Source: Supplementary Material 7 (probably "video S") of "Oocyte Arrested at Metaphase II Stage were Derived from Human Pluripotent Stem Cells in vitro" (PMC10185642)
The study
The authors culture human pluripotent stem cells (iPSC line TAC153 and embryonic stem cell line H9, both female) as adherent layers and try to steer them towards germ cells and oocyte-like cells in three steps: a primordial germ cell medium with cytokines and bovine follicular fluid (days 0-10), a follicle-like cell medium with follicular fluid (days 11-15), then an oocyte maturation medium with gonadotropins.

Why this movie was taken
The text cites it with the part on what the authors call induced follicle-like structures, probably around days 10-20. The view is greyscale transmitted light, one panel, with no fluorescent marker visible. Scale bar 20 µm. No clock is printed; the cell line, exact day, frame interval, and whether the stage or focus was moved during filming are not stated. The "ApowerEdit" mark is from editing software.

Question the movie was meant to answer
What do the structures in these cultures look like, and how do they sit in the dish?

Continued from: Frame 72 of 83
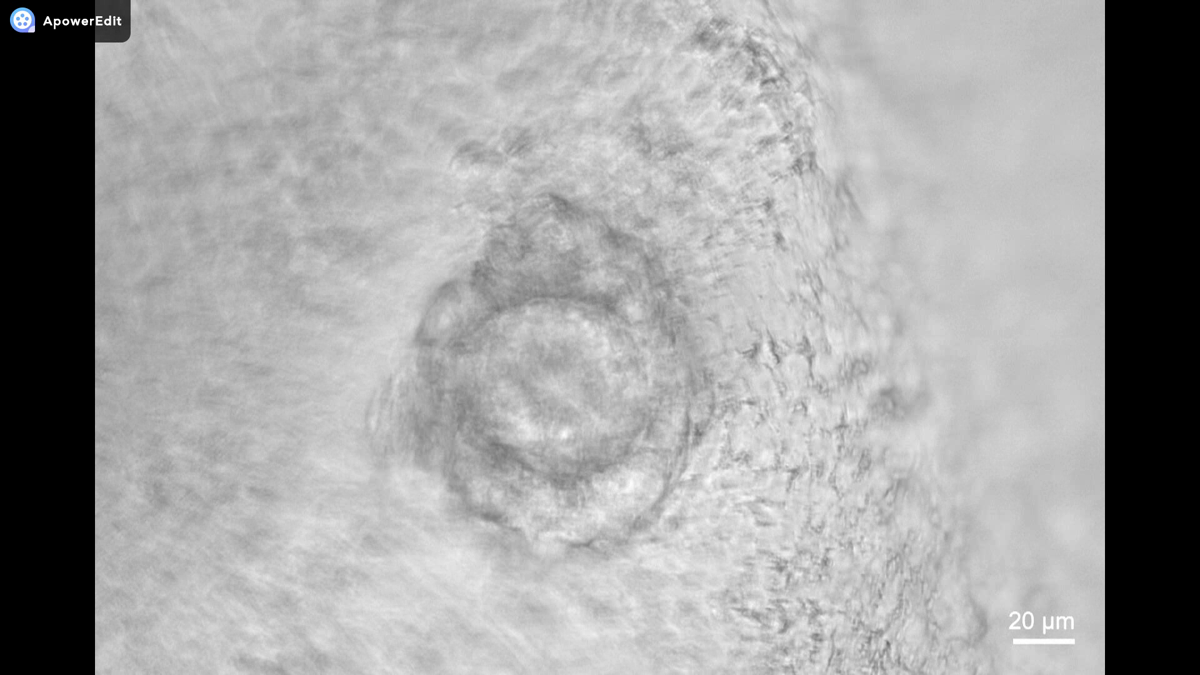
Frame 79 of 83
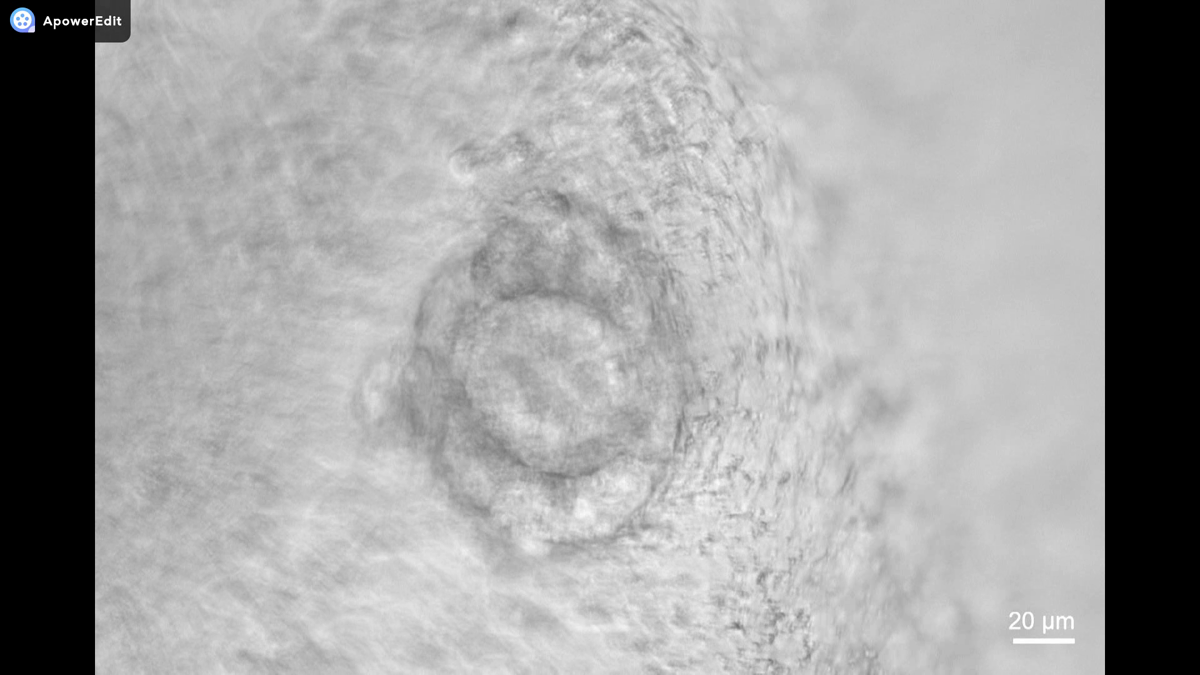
The body probably sits on, or is partly embedded in, the sloping edge of a thick cell and matrix mound. After a hold, one abrupt step moves the sharply focused ridges some 20 µm toward the thin flank, while a blurred dark patch in the outer band stays roughly in place. A tilted surface crossing a new focal level would do this, which makes retraction of the sheet less likely. The ridges now adjoin the thin flank and partly curve around its upper side, as matrix or stretched cells attached to the body might, though overlap is possible.

The core is again sharply bordered above, below and on the thick-rind side, about 54 by 59 µm. Its dark patch has become oblique mottled bands, so the germinal vesicle reading weakens further. Pale, granular lobes beneath the core, and an oval profile about 10 by 18 µm outside the thick-rind flank, fit rind cells. No nucleus or zona is resolved.

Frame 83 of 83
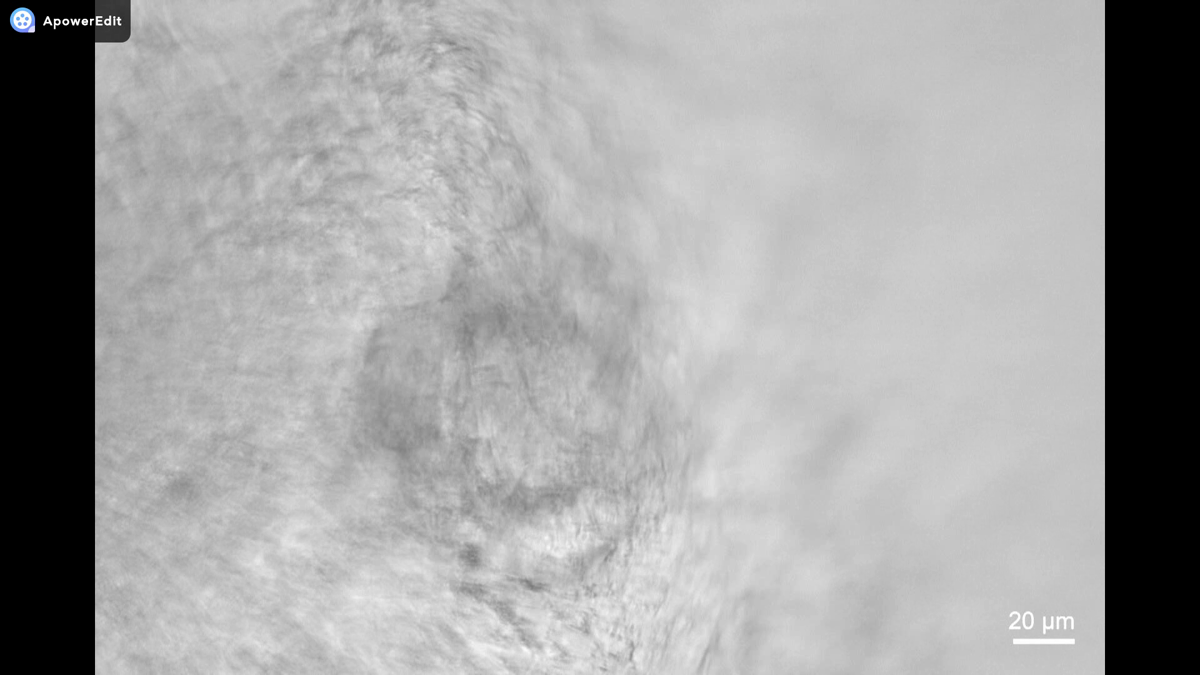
The body is probably embedded in the sloping side of the cell and matrix mound, with the mound's surface wrapping at least one of its faces. After a hold, one abrupt step carries the front of the ridged band about 55-80 µm toward the thick-rind side, so that it now runs into the body's outline, and fine lines cross where the core's border has dissolved. A tilted surface meeting a new focal level explains this better than a sheet sliding over the body.

The direction of that retreat is a clue to depth. The ridged front has now moved toward the body at two successive steps, leaving nearly featureless space behind it. If the mound is attached by a broad base, its cross-section shrinks away from the dish, so focus is probably moving toward the free, medium-facing surface. The fine lines would then be stretched cells or matrix folds lying over the core. A culture lifted from the dish, with a sloping underside, could give the opposite reading.

A darker lobe about 30 by 45 µm, meeting the mound at a sharp crease, may be rind or mound tissue. The crease would suit a body that swells slightly from the slope.

Overall, the movie supports a rounded core inside an uneven, probably multicellular rind, set in a thick culture. It shows no cell behaviour, resolved nucleus or zona, so an oocyte, cyst or cell mass cannot be distinguished without markers.

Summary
In an ovarian follicle, granulosa cells surround the oocyte, feed it through gap junctions and hold it in meiotic arrest, while oocyte factors support granulosa growth. The cytokines and follicular fluid are meant to draw both lineages from one pluripotent culture. Here the culture holds a compact body about 100-110 µm across, with a rounded core of roughly 60-65 µm inside an uneven rind (frame 1).

The movie consists of 20 still views, each held for about four frames, and the body and its surroundings change together at each step. It most likely steps through depth, so the stillness within holds says nothing about the cells, and no growth, division or migration is shown. Successive levels suggest a multicellular rind, with rounded compartments and scallops (frame 22) and flattened profiles (frames 59-60), around a core with a sharp circular border (frame 39). From frame 72 a ridged band appears beside the body, draws closer at frame 79 and crosses its outline by frame 83, as a sloping cell and matrix mound would when refocused. No frame interval is given, so I cannot give times beyond frame numbers.

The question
The movie answers this partly. The structure is a rounded core inside an uneven, probably multicellular rind, shown best at frames 1, 22, 39 and 67. The core's border persists through many levels, which shows a wall around its sides, although it breaks up toward the thin flank at frame 60. The core's height in the plane changes only from about 65 to 60 µm before the border dissolves at the last level, so its closure above and below is not shown directly.

Frames 72-83 suggest that the body is embedded in the sloping side of a thick mound. The ridged front retreats toward the body and leaves nearly featureless space behind it, so focus is probably moving toward the mound's free surface, which would then lie over the core at the last level. This assumes that the culture is still attached by its base; the focus direction is not stated.

The layout resembles a follicle, but no nucleus or zona is resolved, so an oocyte, cyst or cell mass remains possible. One body cannot show how typical it is.

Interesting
1. The core sits off-centre: the rind is about 25-32 µm thick at the tapered end and about 13-19 µm on the thin flank (frames 39 and 69). This could reflect uneven rind growth or one-sided attachment, or a cyst with an uneven wall. I am fairly sure of the asymmetry, but not its cause. Confocal stacks with membrane and nuclear dyes, plus DDX4, ZP2, FOXL2 and AMHR2 staining, would separate these.

2. The core keeps a smooth, nearly circular border inside an irregular rind (frames 39 and 67). Cortical tension or fluid pressure could cause this. I am moderately sure of the shape and unsure of the mechanism. Puncturing the core or changing osmolarity while imaging, with actin labelling, would test for a pressurised lumen versus a tense cell cortex.

3. The ridged mound surface closely borders or overlaps the body (frames 79 and 83). Stretched stromal cells or matrix might anchor it, as a theca-like layer might, but overlap in projection is possible. My confidence is low. Collagen, laminin and actin staining in side-view sections, and gentle detachment of the body, would test anchorage.

